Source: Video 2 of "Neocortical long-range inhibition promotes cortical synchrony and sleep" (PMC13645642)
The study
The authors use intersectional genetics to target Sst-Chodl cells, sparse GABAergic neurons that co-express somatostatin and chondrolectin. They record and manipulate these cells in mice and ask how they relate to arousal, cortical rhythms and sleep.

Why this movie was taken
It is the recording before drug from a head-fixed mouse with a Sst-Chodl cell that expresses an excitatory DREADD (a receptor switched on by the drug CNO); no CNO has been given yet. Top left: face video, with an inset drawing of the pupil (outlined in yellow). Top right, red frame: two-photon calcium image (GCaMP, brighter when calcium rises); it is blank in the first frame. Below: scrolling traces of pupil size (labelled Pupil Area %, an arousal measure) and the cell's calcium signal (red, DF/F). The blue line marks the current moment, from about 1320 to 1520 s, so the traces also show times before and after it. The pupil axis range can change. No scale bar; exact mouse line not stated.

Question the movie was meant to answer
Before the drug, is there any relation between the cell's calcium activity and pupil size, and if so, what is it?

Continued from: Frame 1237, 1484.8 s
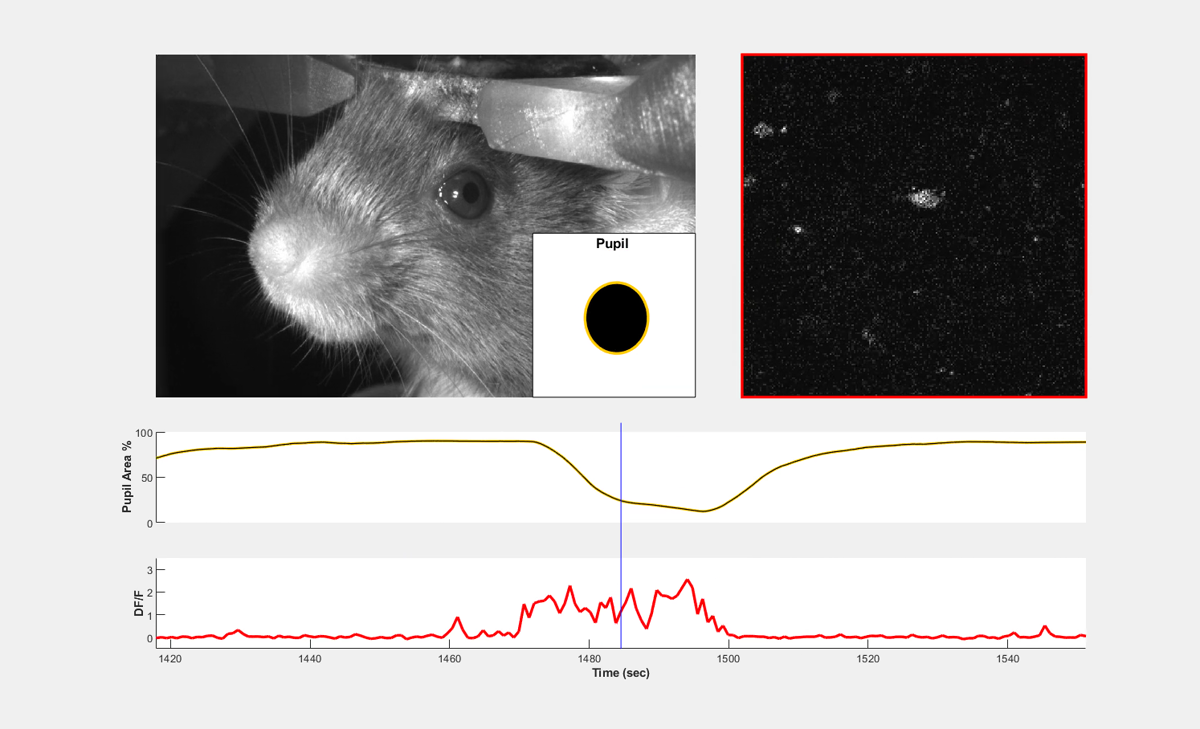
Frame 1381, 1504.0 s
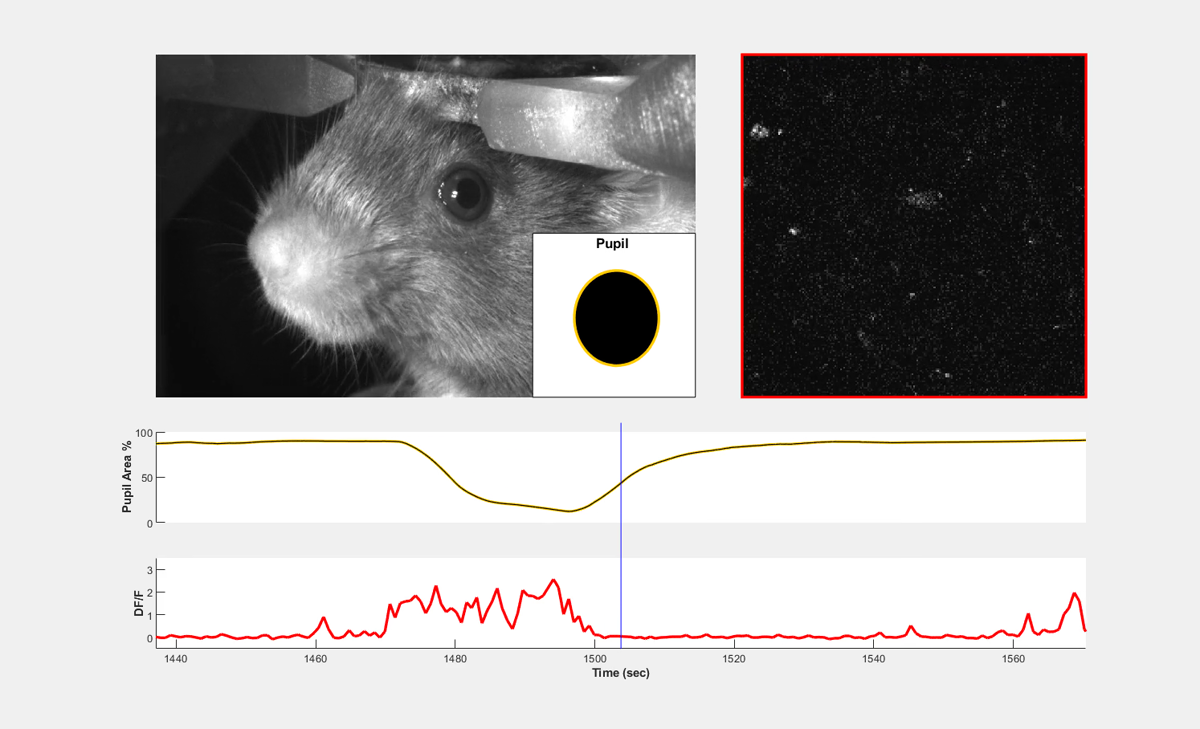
The Sst-Chodl neuron stays active through the mouse's deepest dip in arousal, then winds down as the mouse rearouses. While the pupil creeps from about 24% to 13%, calcium falls to about DF/F 0.5 near 1488 s, then climbs to its episode peak of about 2.5 near 1494 s, when the central soma is brightest. Strong firing with almost no constriction supports coupling to the low-arousal state rather than to the speed of entering it.

Calcium then falls in steps with small rebounds, reaching baseline by about 1500 s, some three seconds after dilation begins. The decline starts before the pupil turns, but firing probably continues past that turn. Suppression may therefore build gradually as neuromodulatory tone or local inhibition returns.

The whiskers and snout first move at about 1500 s, when the decline is almost complete, so movement probably did not start it. The trace ahead shows transients near 1562 and 1569 s with the pupil about 90% and no constriction yet, so the inverse relation remains imperfect.

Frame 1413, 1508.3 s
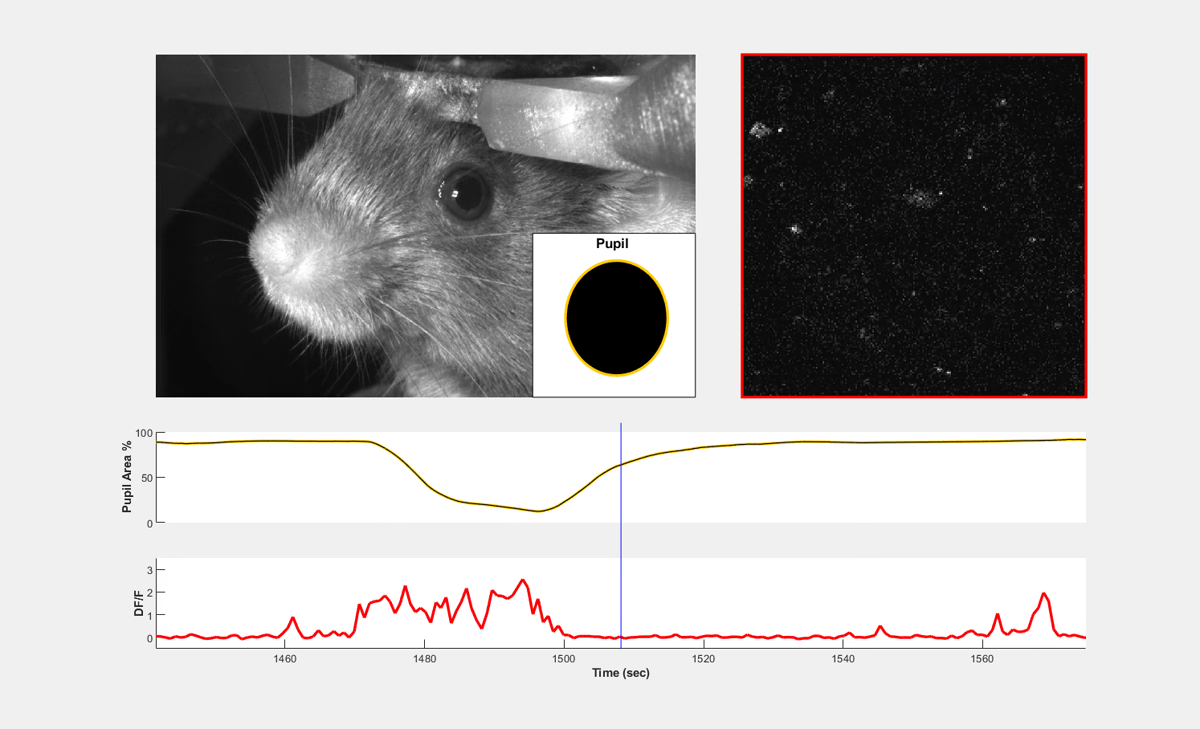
The mouse keeps rearousing and the Sst-Chodl neuron remains silent to GCaMP, so the direction effect of the previous large episode repeats. Its pupil widens from about 44% to 64%, slowing after about 1506 s, while DF/F stays near zero and the central soma remains a dim outline. On the way down, the pupil crossed this same range at about 1477-1480 s with calcium between roughly 1.2 and 2.3. One pupil size thus accompanies opposite cell states, as expected if the sluggish iris lags a cortical state that has already changed, though active suppression during rearousal could produce the same asymmetry.

The whiskers sweep back across the cheek by 1504.7 s and the snout shifts, without a calcium response, so movement again does not excite the cell.

The trace ahead shows the 1569 s transient, at about 2, falling nearly to baseline by 1575 s with the pupil still about 91%. Strong firing therefore does not promptly constrict the pupil, although a later dip remains possible.

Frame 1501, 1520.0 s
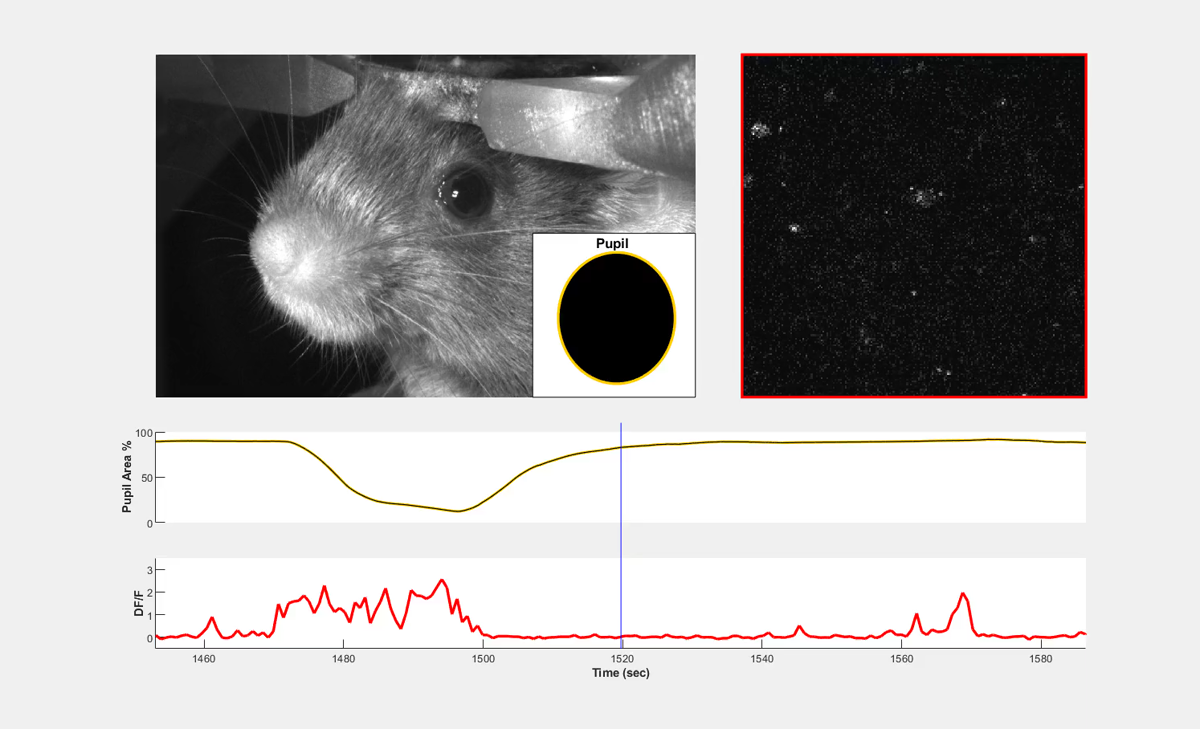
The mouse has nearly completed its rearousal, and the Sst-Chodl neuron stays silent to GCaMP throughout. Its pupil widens from about 64% to 83%, ever more slowly as the iris nears its dilated limit, while DF/F holds near zero and the central soma remains a dim outline. The face moves again near 1509 s without a calcium response. Suppression therefore outlasts the fast phase of dilation, as it did after 1410 s.

The trace ahead now follows the strong 1569 s transient for about 17 s: the pupil eases only from about 92% to 89%. A burst from this cell is thus not sufficient for prompt constriction, and isolated transients, such as those near 1377 s, are poor predictors of one.

Before CNO, then, the relation is inverse but loose: sustained firing accompanies all three dips, starting about two seconds before the two large ones but after constriction had begun in the brief one, and near-silence accompanies most high arousal. A shared brain-state change probably links them. One cell's correlation cannot show causation, which is what activating the DREADD can help test.

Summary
Arousal systems in the awake mouse widen the pupil and reshape cortical activity. The recorded Sst-Chodl neuron, a sparse GABAergic cell, switches between near-silence and repeated bouts of firing, which GCaMP reports as slow calcium transients. From 1320 s the mouse was highly aroused and the cell was quiet. The pupil then shrank three times: to about 65% near 1353 s, 20% near 1404 s and 13% near 1497 s. The cell fired through each dip, at about 1345-1352, 1385-1409 and 1470-1500 s, and the deeper dips came with longer firing. Its soma brightened while neighbouring patches did not follow. As the mouse rearoused, calcium fell to baseline and stayed low, most clearly from 1410 to 1460 s, and bouts of facial movement during and after rearousal brought no calcium rise. Isolated transients at about 1377, 1382 and 1461 s came with the pupil wide. Falling neuromodulatory tone or local inhibition probably releases the cell, while faster cortical input divides its firing into bouts; neither was measured.

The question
Yes: before CNO, this cell's calcium activity and pupil size are inversely related, though loosely. Mean DF/F is about 1.1 with the pupil below 30% and about 0.3 above 80%, and the correlation across the movie is about -0.5. Calcium is high as the pupil shrinks (1392.0 and 1476.8 s) and near zero while it is widening or, mostly, while it is wide (1320.0, 1424.0 and 1520.0 s). The exceptions are the wide-pupil transients, including one near 1569 s in the trace ahead, and brief returns to baseline with the pupil small, near 1401 s. The movie answers clearly for this cell and period but only partly for the cell class, because it shows three dips in one neuron. It cannot show whether the cell lowers arousal or follows its fall.

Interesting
First, sustained firing begins about two seconds before constriction in the two large dips. In the brief first dip only a modest transient led, and the main burst followed constriction onset. Across the recording, calcium correlates best with pupil size some 7 s later (about -0.7). Cortex may change state before the iris responds. I am fairly sure of the order in the large dips but not of the exact lead, since the pupil trace looks smoothed. Simultaneous local field potential, EEG and unsmoothed pupil recording would test this.

Second, one pupil size accompanies opposite cell states: at 44-64% calcium averages about 1.3 during constriction but zero during dilation. Pupil lag or active suppression could explain it. The pattern is clear in both large dips, but its cause is a guess. Imaging noradrenaline and acetylcholine sensors alongside the cell, then silencing VIP cells, could separate these.

Third, firing within dips breaks into bouts several seconds apart while the pupil changes smoothly. Fluctuating cortical input or adaptation after each burst could produce them. I am confident of the bouts and unsure of the mechanism. Imaging several Sst-Chodl cells would show whether bouts are shared, and intracellular recording would separate input from adaptation.

